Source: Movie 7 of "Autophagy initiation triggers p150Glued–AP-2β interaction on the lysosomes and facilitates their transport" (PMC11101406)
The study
The authors inhibit mTORC1, mainly with rapamycin, in cultured rat hippocampal neurons and non-neuronal cell lines, and test what this does to the association of the adaptor subunit AP-2β with the dynactin subunit p150Glued, and to organelle transport.

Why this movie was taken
It belongs to a set (Movies 5-8) following a candidate cargo, the neurotrophin receptor TrkB, together with AP-2β in axons of young living neurons (transfected at about day 5 in culture, filmed about two days later). Neurons express TrkB-GFP (expected green) and mCherry-AP-2β (expected red); overlap looks yellow. Cells received 0.1% DMSO or 100 nM rapamycin for 2 h; the file does not say which, though its order suggests rapamycin (unsure). Single two-colour panel, spinning disc confocal, 63x objective, 37 °C. Methods state 1 s between frames for 3 min, but this file has 252 frames, so timing is uncertain. No clock or scale bar.

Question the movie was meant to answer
Where are TrkB and AP-2β in the axons, do their signals overlap, and do the labelled objects move?

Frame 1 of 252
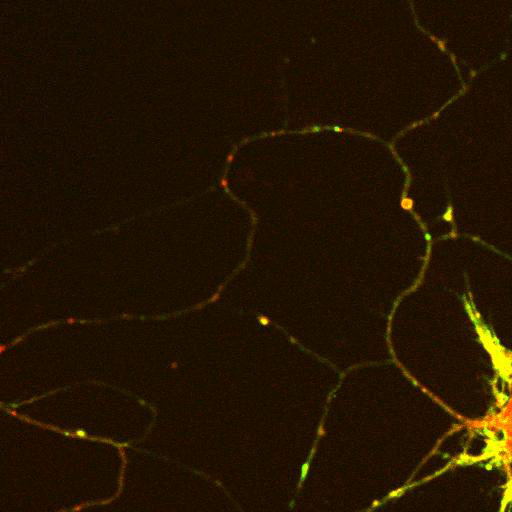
A cultured hippocampal neuron has its cell body at the edge of the field and sends out a thin, branching axon-like neurite, the track on which transport will be judged. In axons, microtubules point their plus ends outward, so kinesins generally carry new TrkB toward the tips, while dynein with dynactin hauls internalised TrkB back to the soma in signalling endosomes or autophagosomes. AP-2 is best known for recruiting clathrin and cargo at the plasma membrane, but earlier work also linked it to p150Glued on TrkB-carrying autophagosomes. The experiment asks whether TrkB and AP-2β share moving carriers, probably here with mTORC1 inhibited, which would also favour autophagy.

At this moment both proteins fill the neurites faintly, consistent with cytosolic AP-2β and TrkB in surface membrane or small unresolved vesicles. Brighter spots stand out: some are mostly TrkB, others mostly AP-2β, notably along the distal axon, and a few carry both, including a large rounded body on the axon that could be an organelle or a swelling. AP-2β dominates the soma interior, while both are strong in the processes around it, where saturation makes overlap uninformative. Overlap at this resolution does not prove a shared carrier; moving together would be stronger evidence, and one frame cannot show motion.

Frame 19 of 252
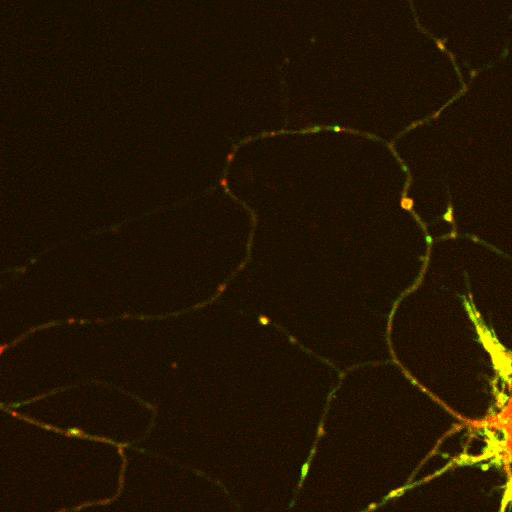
Most labelled structures in these axons are paused or anchored, with only a few carriers moving. The large rounded body, the bright TrkB spots on the main axon and the two AP-2β spots at its bend barely move, as expected for docked organelles, stable endocytic sites or stalled vesicles.

One AP-2β-rich spot on the distal axon does advance steadily, by roughly the width of the rounded body, toward the visible soma along the path, and runs up against a fainter spot just ahead until the two look like one. That retrograde direction fits dynein–dynactin, provided this axon belongs to that cell. Weak TrkB signal moves with it, proportionally more than on the bend spots, so it may be a carrier of both.

On a separate neurite, a small carrier bearing both TrkB and AP-2β pulls away from a larger dual-labelled body and runs about two rounded-body widths away from the branch point, while the larger body drifts the same way by about half a width. The small carrier's two signals move together, better evidence for a shared carrier than static overlap, but this neurite's polarity is unknown, so the motor cannot be inferred.

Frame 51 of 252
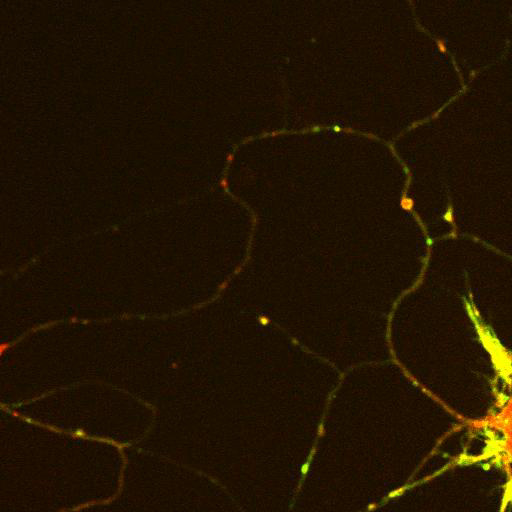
Carriers now separate and move on their own schedules while most structures stay in place. On the distal axon, the two AP-2β-rich spots that had met part again: the leading one goes on toward the soma by about two widths of the rounded body and then nearly halts, while the one behind hardly moves. Neighbours on the same stretch of axon behaving so differently points to motor engagement or tethering of each carrier rather than a block in the axon. Both carry weak TrkB.

In the lower side branch, a TrkB-dominant carrier leaves a bright bulb at about frame 38 and runs some four rounded-body widths toward the fork, reaching an AP-2β-rich swelling on the way. This is the fastest movement so far, and because the branch joins the proximal axon it is probably retrograde.

On the separate neurite, the small dual-labelled carrier runs on, then turns back slightly, and the larger body creeps back toward the branch point, TrkB and AP-2β together in both.

The large rounded body stays put and keeps a dimmer centre inside a rim bearing both proteins. That favours a vacuole-like organelle, or a swelling whose core excludes the label, over a uniformly filled varicosity.

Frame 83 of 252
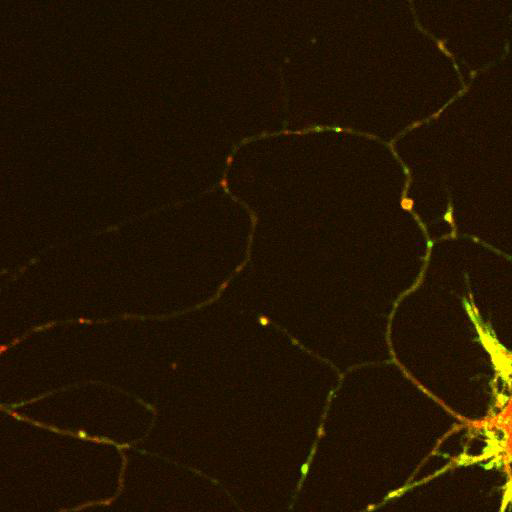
Transport remains stop-and-go. In the lower side branch, the TrkB carrier slips past the AP-2β-rich swelling without stopping, runs about three more rounded-body widths, and settles near frame 64 beside a small protrusion just short of the fork.

Farther out on the distal axon than the earlier pair of carriers, which now rest, another AP-2β-rich spot closes the gap to a neighbour on its soma side that carries proportionally more TrkB; two separate spots at the start now overlap as one brighter spot. The step fits dynein–dynactin, but the frames cannot tell fusion from two objects lying too close to resolve.

On the main axon past the bend, an AP-2β-rich spot with little TrkB starts up early and advances somawards by more than two rounded-body widths, leaving some AP-2β behind on its path. AP-2β can evidently travel without much TrkB.

On the upper branch, a compact AP-2β-rich body with some TrkB stretches toward the fork as an AP-2β-rich part begins to draw out of it, more like a vesicle separating from a cluster than one rigid organelle moving.

The dual-labelled body on the separate neurite takes one small early step toward the branch point, then holds, and the rounded body does not move.

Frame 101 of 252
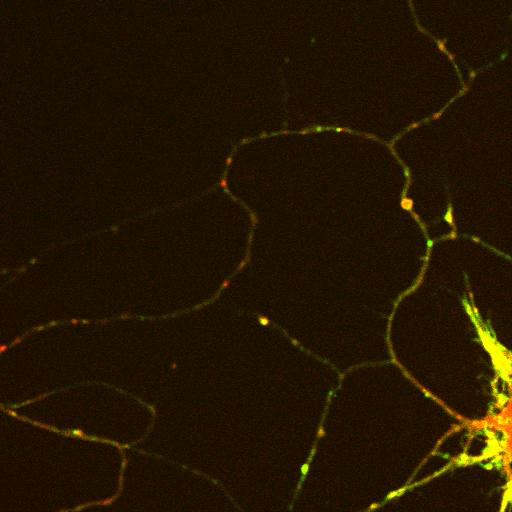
Some structures now reverse direction, typical of cargo pulled by opposing kinesin and dynein activity. On the distal axon, the AP-2β spot that seemed to have merged slips back from its TrkB-richer neighbour, away from the soma, by more than half the rounded body's width before about frame 94. Close apposition therefore looks more likely than lasting fusion, though fission remains possible. The earlier retrograde step was not a committed run home.

The dual-labelled body on the separate neurite also backs away from the branch point and lengthens. TrkB and AP-2β still move together, but the stretching fits a vesicle cluster or swelling as well as one carrier.

On the proximal axon, a TrkB-rich spot creeping toward the soma reaches an AP-2β-bearing spot at about frame 87. The two overlap and look brighter, then the TrkB-rich one lies just past it at the shaft's edge while the AP-2β spot stays behind. One carrier passing another explains this better than AP-2β leaving an endocytic site.

On the upper branch, the AP-2β-rich part drawn from the compact body is now a separate spot heading for the fork. The rounded body and main-axon TrkB spots remain in place.

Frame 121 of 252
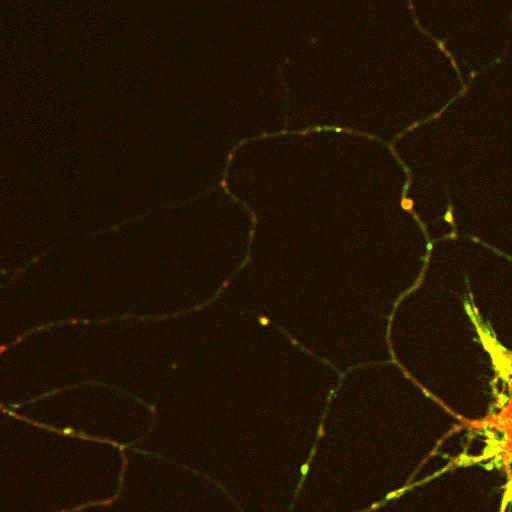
A carrier bearing AP-2β with weaker TrkB now makes a clear retrograde run. On the distal axon, the leading spot of the earlier pair covers about three widths of the rounded body, nearly all of it between frames 104 and 116, then pauses before the bend; the spot that trailed it hardly moves. Its TrkB and AP-2β signals travel together, with proportionally more TrkB than on the bend spots, so this is good evidence for a shared carrier in an axon whose direction is known if it belongs to the visible soma. Sudden release after a long pause fits dynein winning over a tether or an opposing motor.

TrkB-rich structures also move somawards. A TrkB spot above the rounded body runs down toward it by more than that body's width. The one at the branch point below it holds still, then shifts by less than its own length and stays there, and another, in the side branch beyond the upper fork, edges toward that fork. TrkB clearly outweighs AP-2β on each.

At the bend, the leading AP-2β spot slips a little somawards while its neighbour stays, so adjacent AP-2β sites move independently. The dual-labelled body keeps backing away from the branch point, mostly in one step, and becomes compact again, favouring a coherent organelle or tight cluster over a swelling emptying out.

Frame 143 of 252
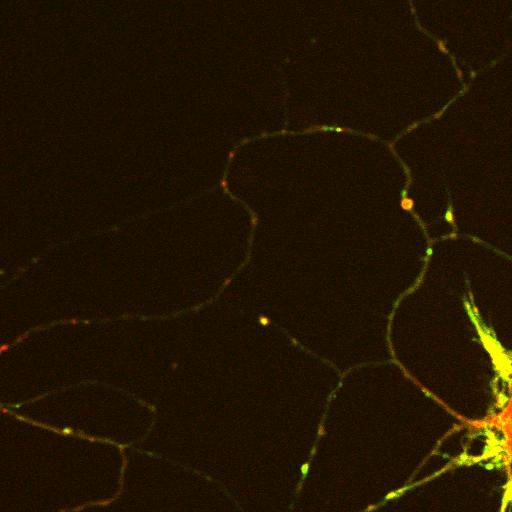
TrkB carriers make several clear moves, mostly toward the soma and in brief steps after long pauses. The TrkB spot at the branch point below the rounded body sits still for nearly the whole interval, then shifts somawards by about its own length. In the lower side branch, the TrkB spot that had been parked near the protrusion leaves it late and travels up almost to the fork, while fainter TrkB stays behind. Such abrupt release fits small endosomes held by tethers or opposing motors until dynein wins briefly, although the motor is not identified here.

On the main axon, the AP-2β-rich spot that had been creeping somawards catches up with the outer TrkB spot at about frame 130. The two then move on together by about the rounded body's width toward a bright spot that does not move. Either they share a track or they have become attached; this is joint movement of TrkB and AP-2β, though it began as two objects.

The distal carrier bearing both proteins takes one last short step and stops, and the AP-2β-rich spot on the upper branch slides on toward the fork. The dual-labelled body has stopped, its two signals still together. TrkB beside the rounded body has gathered into a compact spot against its rim; contact does not show fusion.

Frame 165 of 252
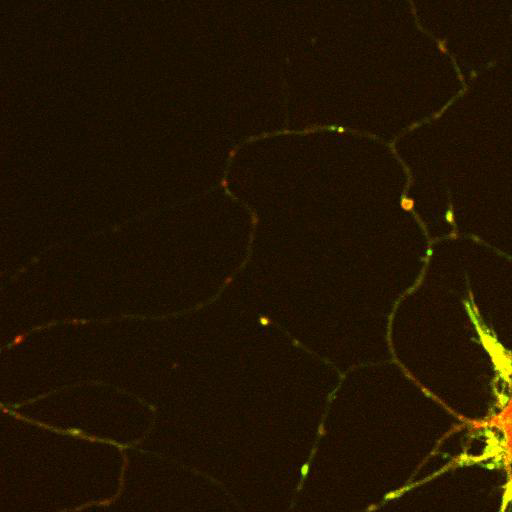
A large AP-2β-rich body in the far distal axon now makes a clear, sustained retrograde run. It rests at the field edge for the first third or so of the interval, then releases and advances steadily toward the soma by about one and a half times the rounded body's width. Its sustained direction fits dynein–dynactin pulling an AP-2β-bearing organelle, though p150Glued is not labelled. TrkB is weak on it, and a separate TrkB-rich spot follows just behind, so the two proteins can travel the same way on neighbouring carriers. A pair of weaker spots farther along the same axon hardly shifts, which argues against drift of the whole neurite.

The dual-labelled body resumes creeping toward the branch point, then steps and stretches at the end. TrkB and AP-2β stay together, but the renewed stretching keeps a cluster plausible.

On the main axon, the outer TrkB spot and the AP-2β travelling with it reach the bright stationary spot at about frame 150 and stop against it. The AP-2β-rich spot on the upper branch nears the fork. TrkB beside the rounded body now lies along its rim, as if docked, although fusion cannot be resolved.

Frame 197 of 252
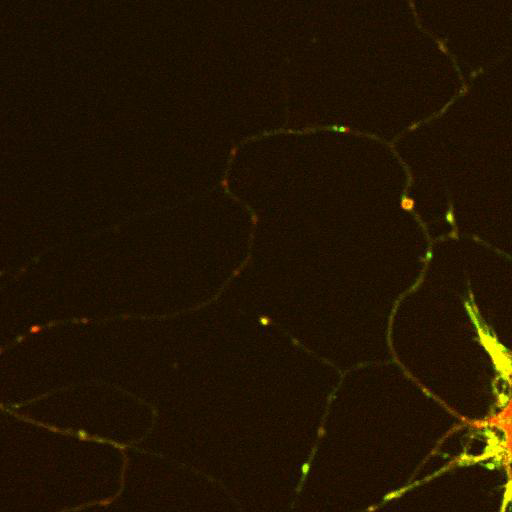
The large AP-2β-rich body keeps travelling retrogradely, but its earlier steady run has broken into steps. It advances, pauses, stretches forward along the axon as two unequal parts, then regains a compact shape farther somawards and stops, having covered nearly twice the rounded body's width. A front pulled ahead of a lagging rear would fit dynein hauling a partly tethered organelle, though two adjacent vesicles could look similar. From about frame 185 a TrkB-rich carrier comes in from beyond the field behind it and gains rapidly, covering about two rounded-body widths.

In the lower side branch, the TrkB carrier that left the bulb passes the fork and moves onto the link to the proximal axon, so its long stop-and-go journey does lead toward the soma. Past the upper fork, a spot bearing both proteins runs about two rounded-body widths toward the main axon, and the AP-2β-rich spot on the upper branch reaches the fork.

On the main axon, AP-2β now lies immediately on the soma side of the bright TrkB spot it had overlapped; sequential imaging of a moving dual-labelled object could mimic a small offset. The branch-point TrkB spot makes another short somaward step. The dual-labelled body shifts early, becomes compact and pauses, its two signals still together.

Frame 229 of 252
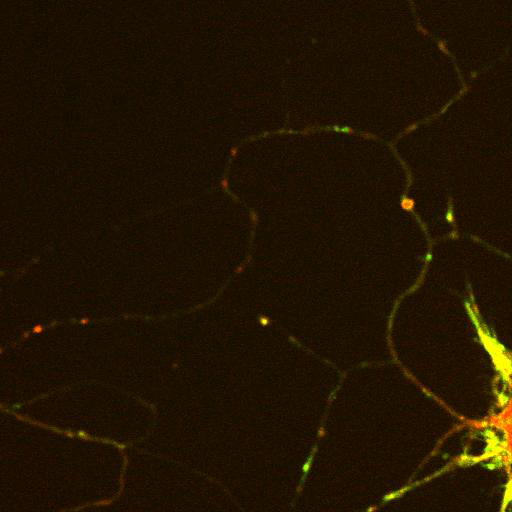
A TrkB-rich carrier now overtakes the stalled AP-2β body. It reaches the body's rear at about frame 201, overlaps it for some ten frames, emerges on the soma side and runs on to the next AP-2β spot, some six rounded-body widths in all. The body itself gains less than its own length. Since a TrkB carrier can pass, the axon is not blocked there; the AP-2β body must be held by its own tether or motors, and the two probably use different microtubules. The overlap does not show that anything was exchanged. A weaker AP-2β spot creeps closer behind the body.

On the main axon, the two bright TrkB spots hold their place while AP-2β beside them leaves from about frame 215, sliding more than the rounded body's width somawards as it fades. AP-2β leaving a stationary TrkB site fits separable neighbouring carriers better than one shared one.

On the upper branch, an AP-2β-rich spot from beyond the field advances about two rounded-body widths toward the fork with little obvious TrkB, probably another retrograde carrier. The TrkB-rich bulb in the lower side branch stretches toward its fork without leaving. The dual-labelled body stays put, both signals together, as a fainter second spot becomes distinct beside it, which keeps a cluster plausible.

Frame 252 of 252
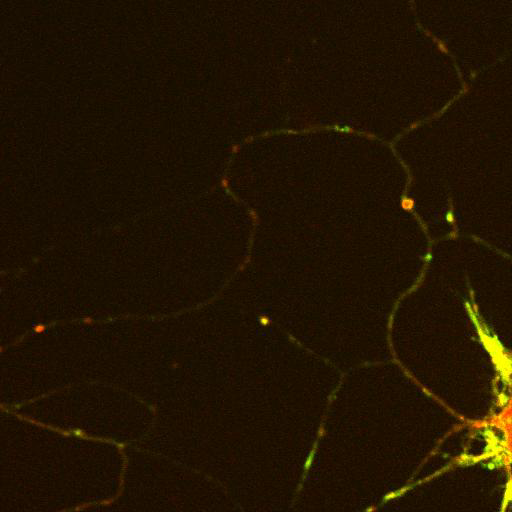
One carrier keeps running while most others stall. The TrkB-rich carrier that overtook the large AP-2β body reaches the next AP-2β spot, overlaps it near frame 233, and by frame 240 has passed to its soma side; it ends more than two rounded-body widths farther somawards while that AP-2β spot stays behind. Passing two AP-2β-rich structures in turn without either following argues that this TrkB cargo is not simply being pulled together with them. The large AP-2β-rich body hardly advances, and the weaker spot behind it closes the last gap and is no longer distinct; whether it joined the body cannot be resolved.

Farther along, weak AP-2β spots edge somawards, and the AP-2β-rich spot on the upper branch draws up to a brighter AP-2β body nearer the fork, which fits short dynein pulls.

On the separate neurite, the dual-labelled body shifts slightly toward its fainter neighbour, but the two remain separate. The TrkB-rich bulb in the lower side branch stretches slightly toward its fork, while the main-axon TrkB spots and rounded body hold.

Over the movie, TrkB and AP-2β overlap at some sites and sometimes move together, but the longest moves involved TrkB-rich carriers. Without a control, the effect of rapamycin cannot be judged here.

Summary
In axons, kinesin and dynein–dynactin pull organelles along microtubules, and tethering often holds them still. This neuron's TrkB and AP-2β structures mostly waited, punctuated by moves that on the traced axon were nearly all toward the soma. If frames are 1 s apart, the movie lasts about 4 min, but timing is uncertain.

By frame 51, two distal AP-2β-rich carriers with weak TrkB had met and parted; the leading one then ran somawards, mostly at frames 104 to 116, covering some seven rounded-body widths by frame 130. A TrkB-dominant carrier left a bulb in the lower side branch at about frame 38 and, after long pauses, crossed the fork toward the proximal axon by frame 197. A large AP-2β-rich body ran about three and a half rounded-body widths between frames 151 and 190, then nearly stalled, and a TrkB-rich carrier overtook it at frames 201 to 218 and ran on to the end. The branch-point TrkB spot crept about two widths in small steps. A dual-labelled body on a separate neurite moved back and forth, ending near its start, and the rounded body stayed put. Signal brightens around frame 100 before fading, so focus as well as bleaching affects brightness. Somaward motion fits dynein, assuming the axon belongs to the visible soma, but no motor was labelled.

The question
The movie answers partly. TrkB and AP-2β lie along the axon and its branches, as faint continuous signal and discrete spots (frame 1). Overlap is selective: the rounded body, the dual-labelled body, a branch-end bulb and, early on, the brightest main-axon spot carry both; the bend spots and large distal body are AP-2β-rich; the branch-point spot is TrkB-rich. Some objects move, intermittently (frames 19, 51, 121, 197, 229, 252). Joint movement occurs: the small carrier on the separate neurite, the distal carrier of frames 104 to 116, and the main-axon pair of frames 130 to 150. But the longest moves were by TrkB-rich carriers, which passed AP-2β structures without taking them along, so common co-transport is not shown. Treatment is unstated and no control is included, so rapamycin's effect remains unanswered.

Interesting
First, the rounded body shows from the start a rim of both proteins around a dimmer centre, and a TrkB spot runs down to it and lies against the rim (frames 101 to 165). It could be a vacuole-like endosome or autophagic organelle receiving TrkB, or an axonal swelling. The rim is fairly clear; its identity and any fusion are uncertain. Rab7, LC3 and LAMP1 markers with correlative electron microscopy would test this.

Second, a TrkB-rich carrier overtakes the stalled AP-2β body and then a second AP-2β spot (frames 201 to 252). The passing is clear; that the carriers use different microtubules or motor sets is a guess. Tracking with labelled microtubules and p150Glued would test it.

Third, AP-2β joins TrkB and later leaves it: an AP-2β spot meets the outer main-axon TrkB spot at about frame 130, both reach the bright spot by 150, and AP-2β slides away from the stationary TrkB at about 215. AP-2β could bind carriers briefly, or separate vesicles could be meeting and parting. Faster simultaneous two-colour super-resolution imaging, with photoactivated TrkB and acute dynein inhibition, would distinguish these.

